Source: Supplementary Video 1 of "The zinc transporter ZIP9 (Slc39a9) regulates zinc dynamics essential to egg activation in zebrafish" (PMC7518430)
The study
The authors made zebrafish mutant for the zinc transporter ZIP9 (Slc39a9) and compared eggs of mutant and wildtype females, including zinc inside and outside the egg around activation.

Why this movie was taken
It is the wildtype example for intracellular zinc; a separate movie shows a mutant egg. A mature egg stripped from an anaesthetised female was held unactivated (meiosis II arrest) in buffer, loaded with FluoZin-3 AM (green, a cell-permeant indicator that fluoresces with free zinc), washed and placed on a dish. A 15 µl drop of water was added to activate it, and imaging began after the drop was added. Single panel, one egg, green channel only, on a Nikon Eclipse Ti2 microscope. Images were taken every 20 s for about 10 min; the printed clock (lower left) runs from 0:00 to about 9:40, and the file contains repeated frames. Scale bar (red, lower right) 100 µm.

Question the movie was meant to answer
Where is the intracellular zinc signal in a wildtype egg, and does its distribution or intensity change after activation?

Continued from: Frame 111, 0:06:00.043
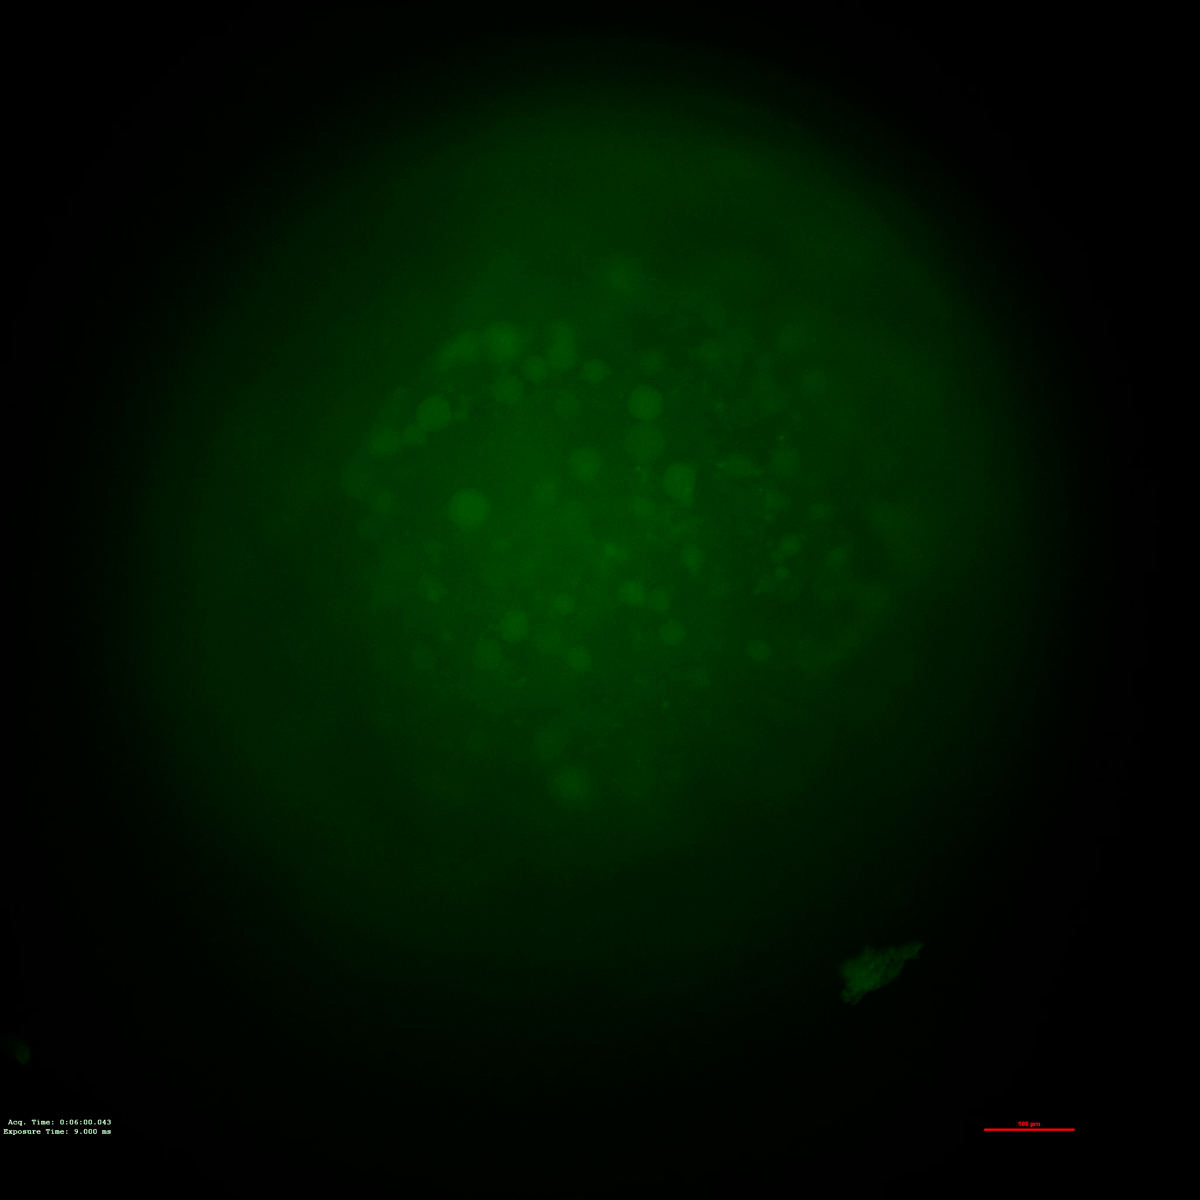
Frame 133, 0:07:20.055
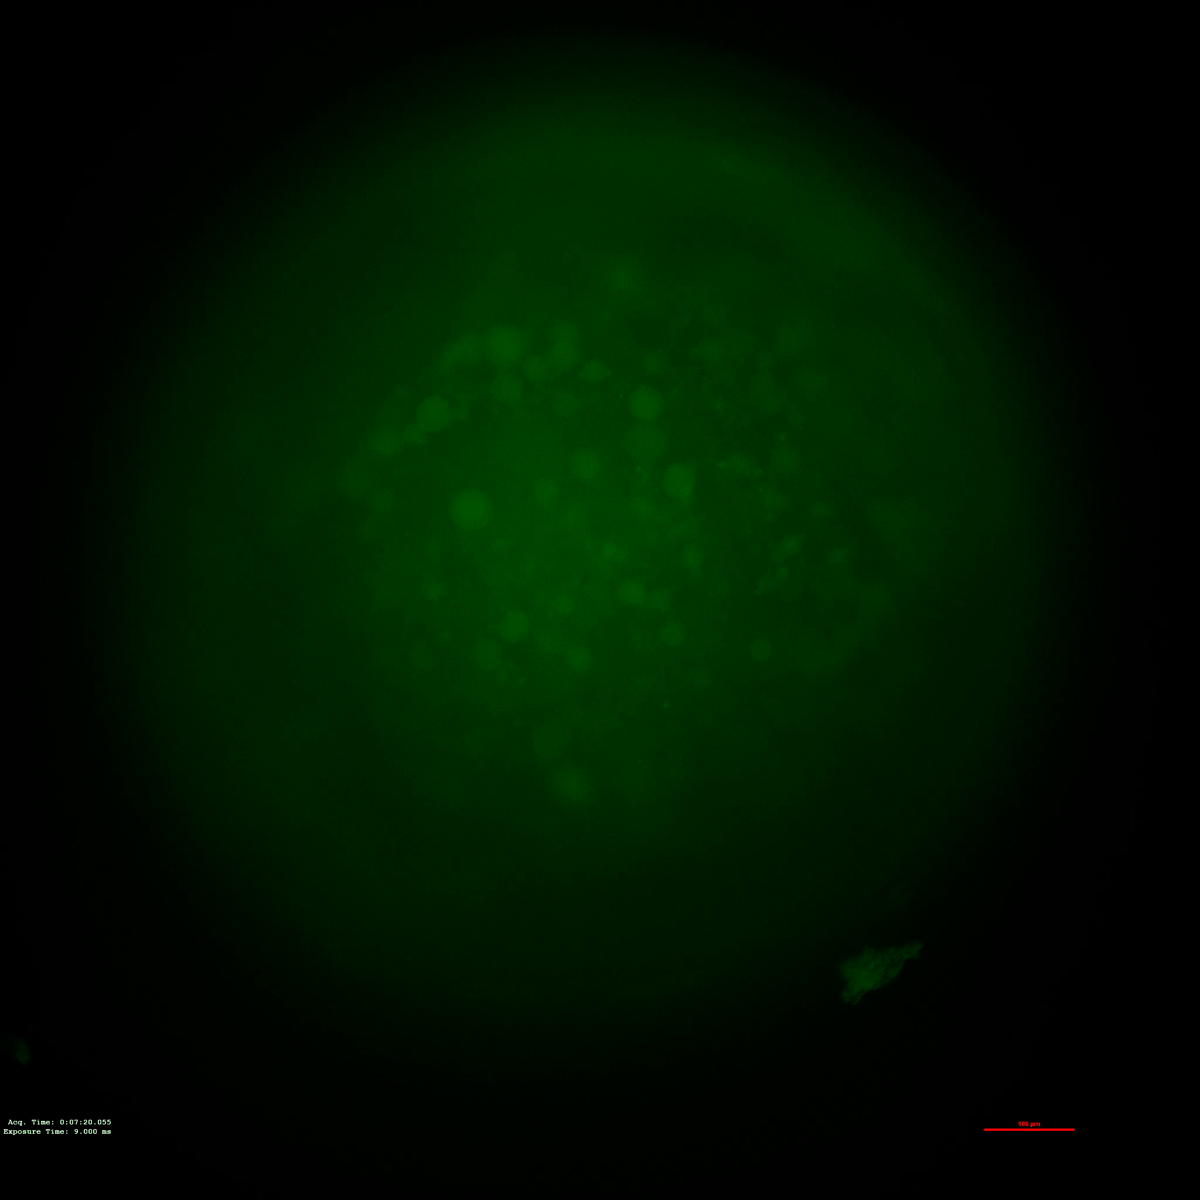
The egg keeps its remaining zinc stores through this interval, so release in this part of the cortex has probably ended or become too slow to detect. The large round FluoZin-3-bright compartments, including the central pair and the flat-sided one beside them, hold their places and outlines. None disappears in a step. A few flank spots and soft-edged compartments near the centre lose a little more contrast, which bleaching or slight defocus could explain as well as leakage.

The clearest gradual change is at the margin nearest the flank, where a faint, broad band of signal now follows the egg's outline, with a slightly darker arc inside it. Released zinc and dye held beneath a lifting chorion could produce this, but so could a shift in the out-of-focus cortex. No chorion edge is resolved, so the band is only a hint of successful activation. The fixed compartments still show no streaming toward a blastodisc.

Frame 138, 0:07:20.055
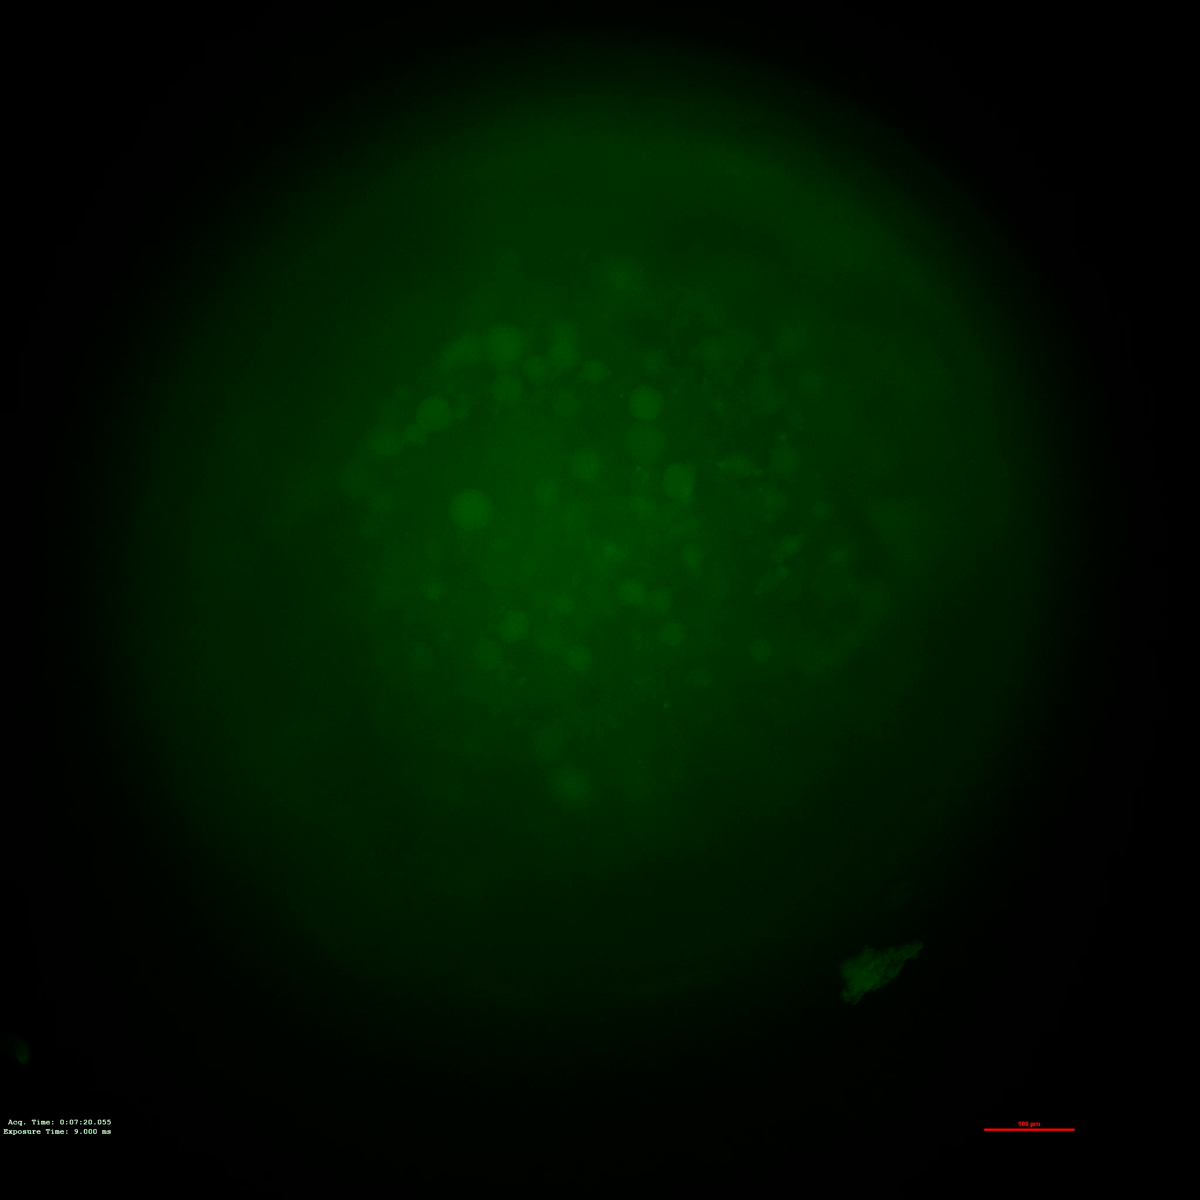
The egg shows no new activity here: the clock still reads 0:07:20, and this is the same exposure repeated. The large FluoZin-3-bright compartments, including the central pair and the flat-sided one beside them, are unchanged, but that adds no evidence that their zinc is stably held.

The faintest flank compartments look slightly different between the two copies although no time has passed, so video compression alone can alter them. The small contrast losses I noted there at 7:20 are therefore too weak to count as zinc leakage. The early disappearances of distinct compartments were much larger and never reversed, so the case for release, probably by cortical granule exocytosis, still rests on them.

The last exposures can still test whether the peripheral band becomes a resolved space under a lifting chorion, and whether the surviving stores, unreleased granules or yolk globules, stay full.

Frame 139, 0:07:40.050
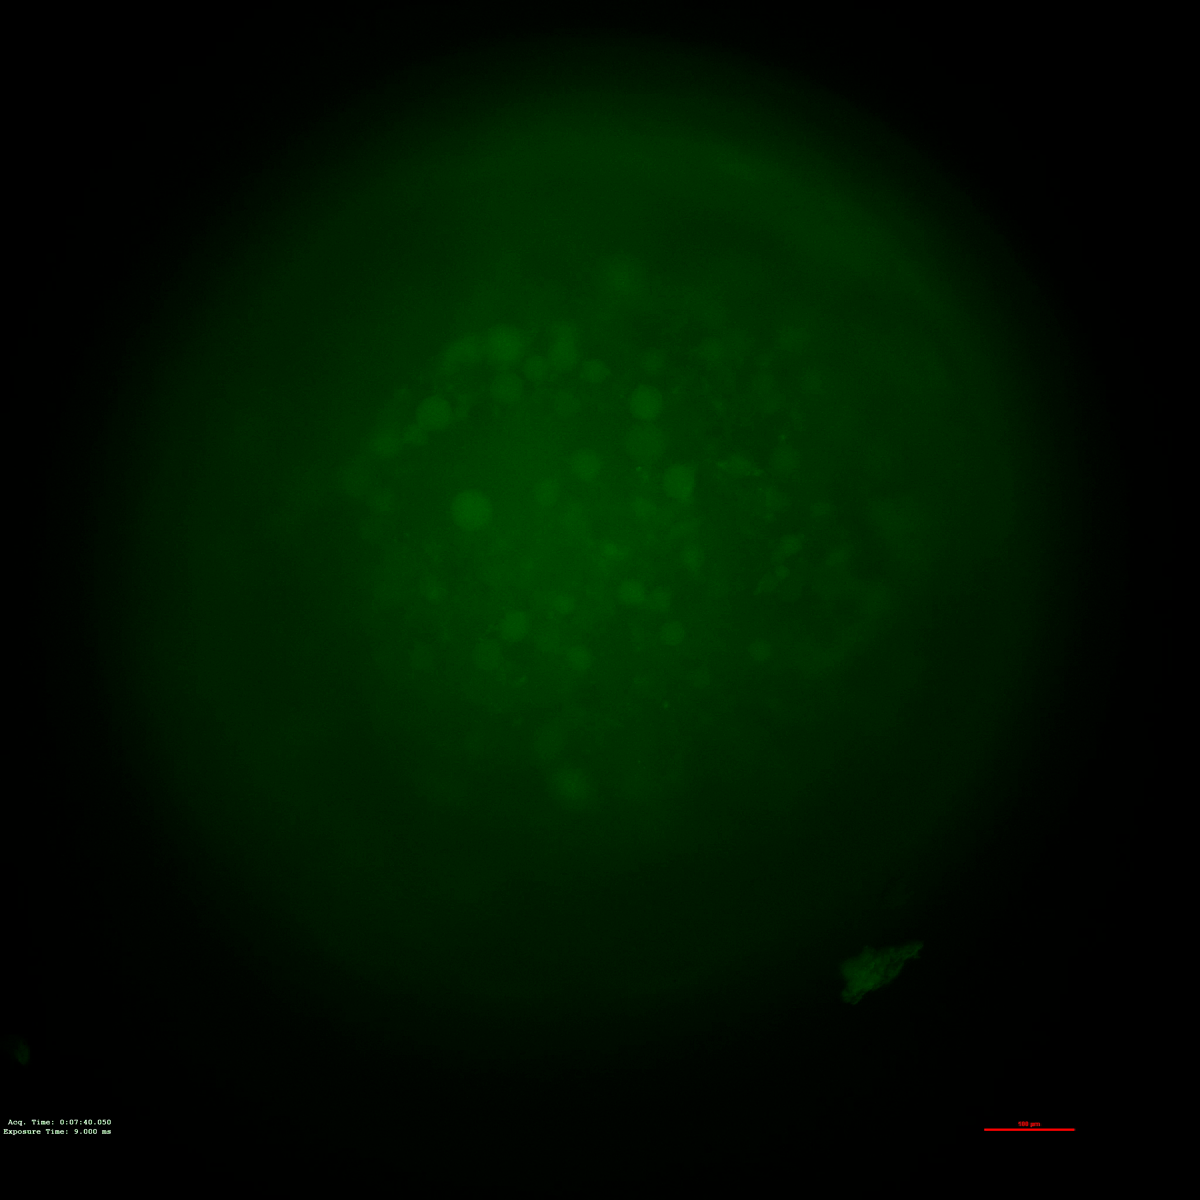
The egg holds its remaining zinc stores through this 20 s step, a real new exposure this time. The large FluoZin-3-bright compartments, including the central pair and the flat-sided one beside them, keep their places and outlines, and none empties. A few faint compartments in the central and lower groups look slightly softer, but the change is no larger than the difference between repeated copies, so it is not evidence of release. The contrast with the first 20 s, when many small compartments were lost, supports an early burst of release, probably cortical granule exocytosis, followed by a stable remainder.

The band along the flank margin strengthens slightly, and the darker arc inside it becomes a little more distinct. The step is small, but it exceeds the difference between repeated copies and runs the same way as the earlier widening of the outer glow. A chorion that is still lifting, with a fluid-filled space beneath it, could produce this. Out-of-focus cortex remains possible, because no sharp edge is resolved.

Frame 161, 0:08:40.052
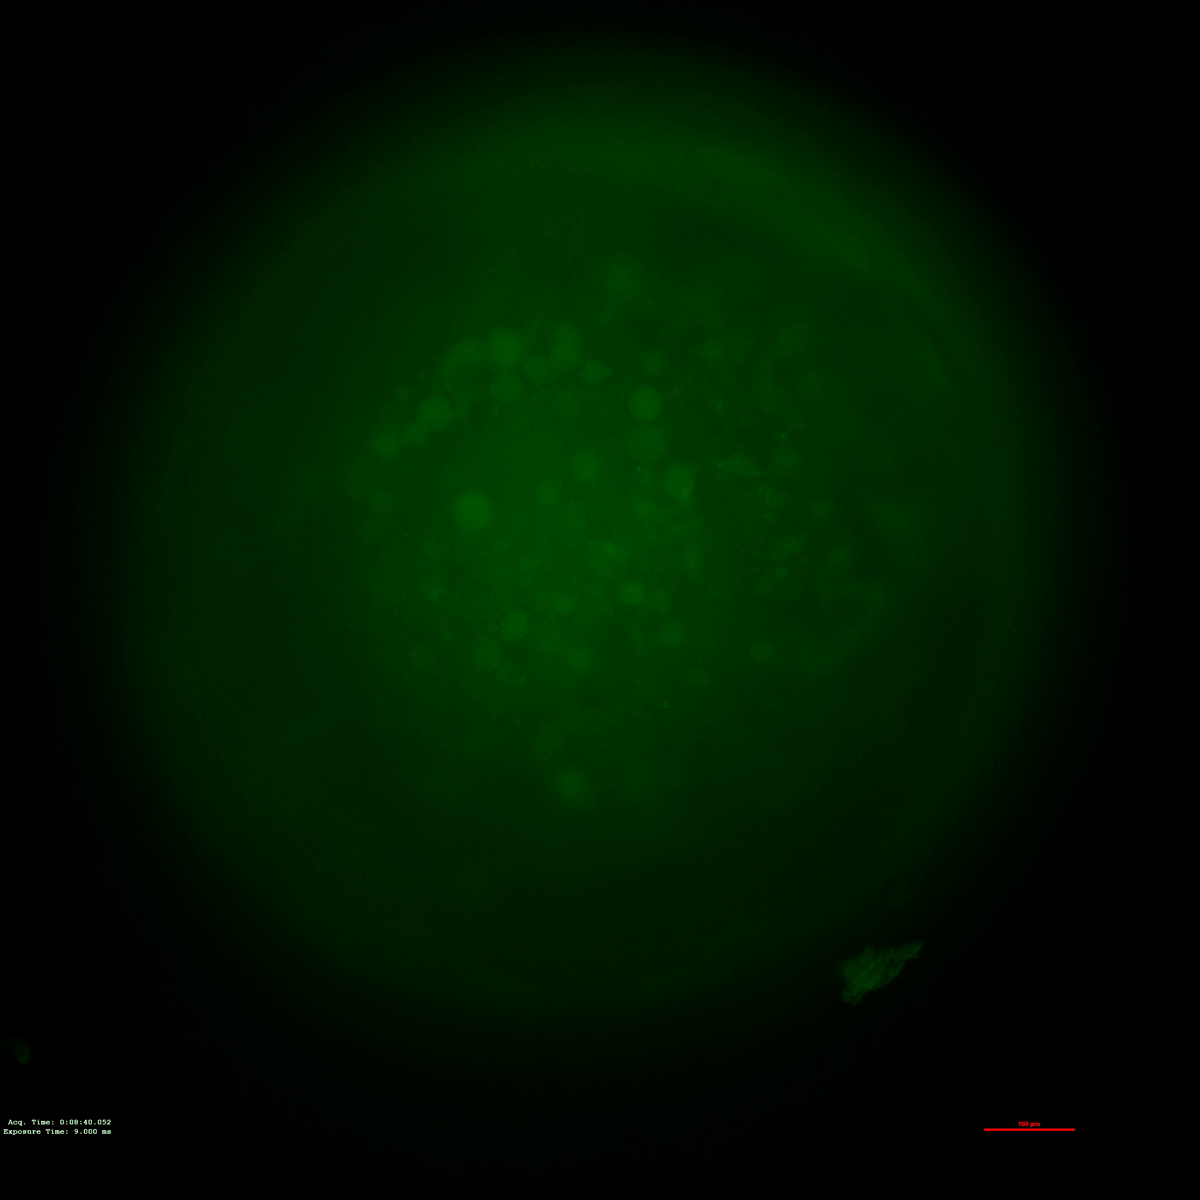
The egg's outer layer is probably still changing even though its remaining zinc stores hold. Over this minute the peripheral FluoZin-3 band on the flank side strengthens, its inner dark arc becomes clearer, and the glow there reaches slightly farther outward. The central pair and flat-sided compartment barely move, so a simple sideways shift of the whole egg does not explain it. A chorion lifting as fluid enters the space beneath it would fit, with the band carrying released zinc and dye or just dye on the envelope. No sharp chorion edge is resolved, however, and a change in the egg's deeper contour remains possible.

Several already faint compartments toward the flank and at the opposite edge of the group soften further, but no distinct one empties abruptly. Envelope lifting could therefore continue after most local release, since swelling of the space depends on water uptake as well as exocytosis itself.

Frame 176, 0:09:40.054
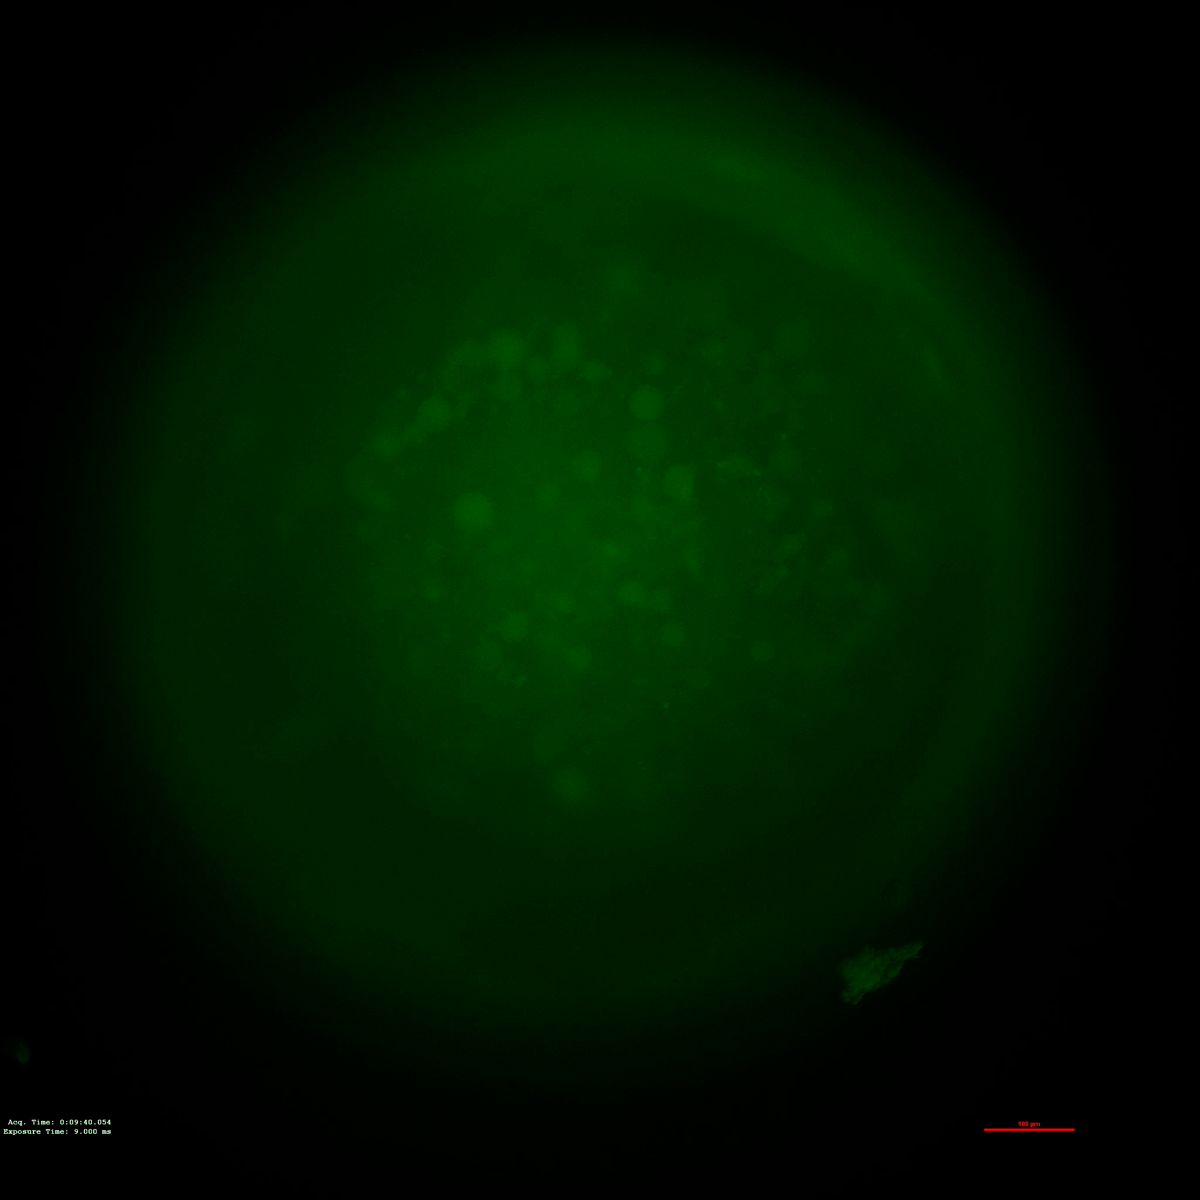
The egg's periphery keeps changing while its remaining zinc stores stay put. The FluoZin-3 band on the flank side becomes broader and stronger over this minute and now also follows the margin beyond the small flank cluster. The arc inside it stays darker, and a thin streak near the band's inner edge becomes easier to see. Continued growth in the same direction makes random flicker unlikely and fits a lifting chorion. Released zinc would light the fluid beneath it only if de-esterified dye were there too, and a slowly changing egg contour or focus could look similar, so lifting remains unproven.

The central pair and the flat-sided compartment persist; a few lower ones soften without emptying abruptly. Across the movie, this wildtype egg shows its brightest signal in discrete compartments, loses many early, then keeps a substantial remainder. The total signal does not fall with them but ends roughly 40% higher, so the losses went with redistribution rather than with overall dimming. Early cortical granule exocytosis is the likeliest cause, with late granules or yolk stores left behind. No streaming toward a blastodisc is visible, so how fully the egg activated remains uncertain.

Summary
The zebrafish egg's sharpest FluoZin-3 signal is in well over a hundred round compartments up to about 45 µm across, most likely cortical granules. Water normally triggers a calcium rise that makes these granules fuse with the plasma membrane; their contents then help lift the chorion. Calcium and fusion are not shown directly here.

From 0:00 to 0:20 about half of the smallest compartments lost most of their contrast, against about one in twenty of the large ones. By 0:40–1:00 larger ones were fading, and the brightest central one was a diffuse patch by 2:20. The ground between the central ones brightened by about half by 1:40, then levelled off, consistent with spreading contents or defocused light. Losses slowed after about 1:20, and a dim remainder persisted to 9:40.

The periphery changed throughout. The glow's lumpy outline, about 940 µm across, began to widen in the first 20 s, reached about 1.08 mm by 2:20 and became a smooth circle of about 1.16 mm, with a marginal band strengthening after 7:20. The compartments shifted only slightly and did not spread apart. In the companion wildtype movie of extracellular zinc, a clearly visible envelope grows over a similar range, to about 1.1 mm. A lifting chorion therefore seems likely, and the egg probably activated, although no streaming or blastodisc was resolved.

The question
The movie answers this partly. At 0:00 the strongest distinct signal is in round compartments whose size, shape and early loss fit cortical granules, but no granule marker confirms it, and some survivors could be yolk globules. Both distribution and intensity change after water is added: 0:00 against 0:40 shows stepwise losses, 1:40 shows dimmer compartments in a brighter central haze, and 7:20 to 9:40 shows signal strengthening at the margin. Total signal rises about 20% by 1:40 and about 40% by the end, so bleaching alone cannot explain the losses. Material lying on the dish stays sharp and in place, which argues against stage drift but not against the egg moving in depth. In wildtype eggs studied elsewhere, granule fusion was seen at 60 s and exocytosis was complete by 180 s (PMC4072560), which matches the early losses. The change is clear; its chemistry is not. Zinc loss, dye loss and local defocus can all dim a compartment, and no image precedes water. The movie cannot measure how much zinc left the egg.

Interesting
First, large compartments emptied individually, some over minutes, while similar neighbours persisted. Two adjacent central ones faded in succession, perhaps because one fusion promotes the next. I am confident of the asynchrony but unsure of that link. Fast confocal imaging with a membrane dye and a granule-content marker could test it.

Second, some compartments became angular early. One right of centre was round at 0:00, flattened on one side at 0:20 and clearly flat-sided by 0:40, and it stayed so to 9:40; a nearby one was wedge-shaped by 0:40 and later ragged. This coincides with the main losses, so they may be pressed as the cortex rearranges, or be partly discharged granules retaining zinc-binding matrix. The shape change is fairly clear, its cause a guess. Electron microscopy or lectin staining of eggs fixed at these times could help.

Third, the outer glow widened from the start, but the marginal band strengthened only after most visible losses had ended. The companion mutant egg also lost vesicles, yet its outline shrank slightly and its total signal fell, so widening is not an automatic result of imaging; with one egg of each kind, this is only a hint about ZIP9. Released zinc and dye may collect under the chorion or bind to it; I am moderately sure. A zinc chelator in the water, an impermeant zinc dye and optical sections would separate these from focus changes.

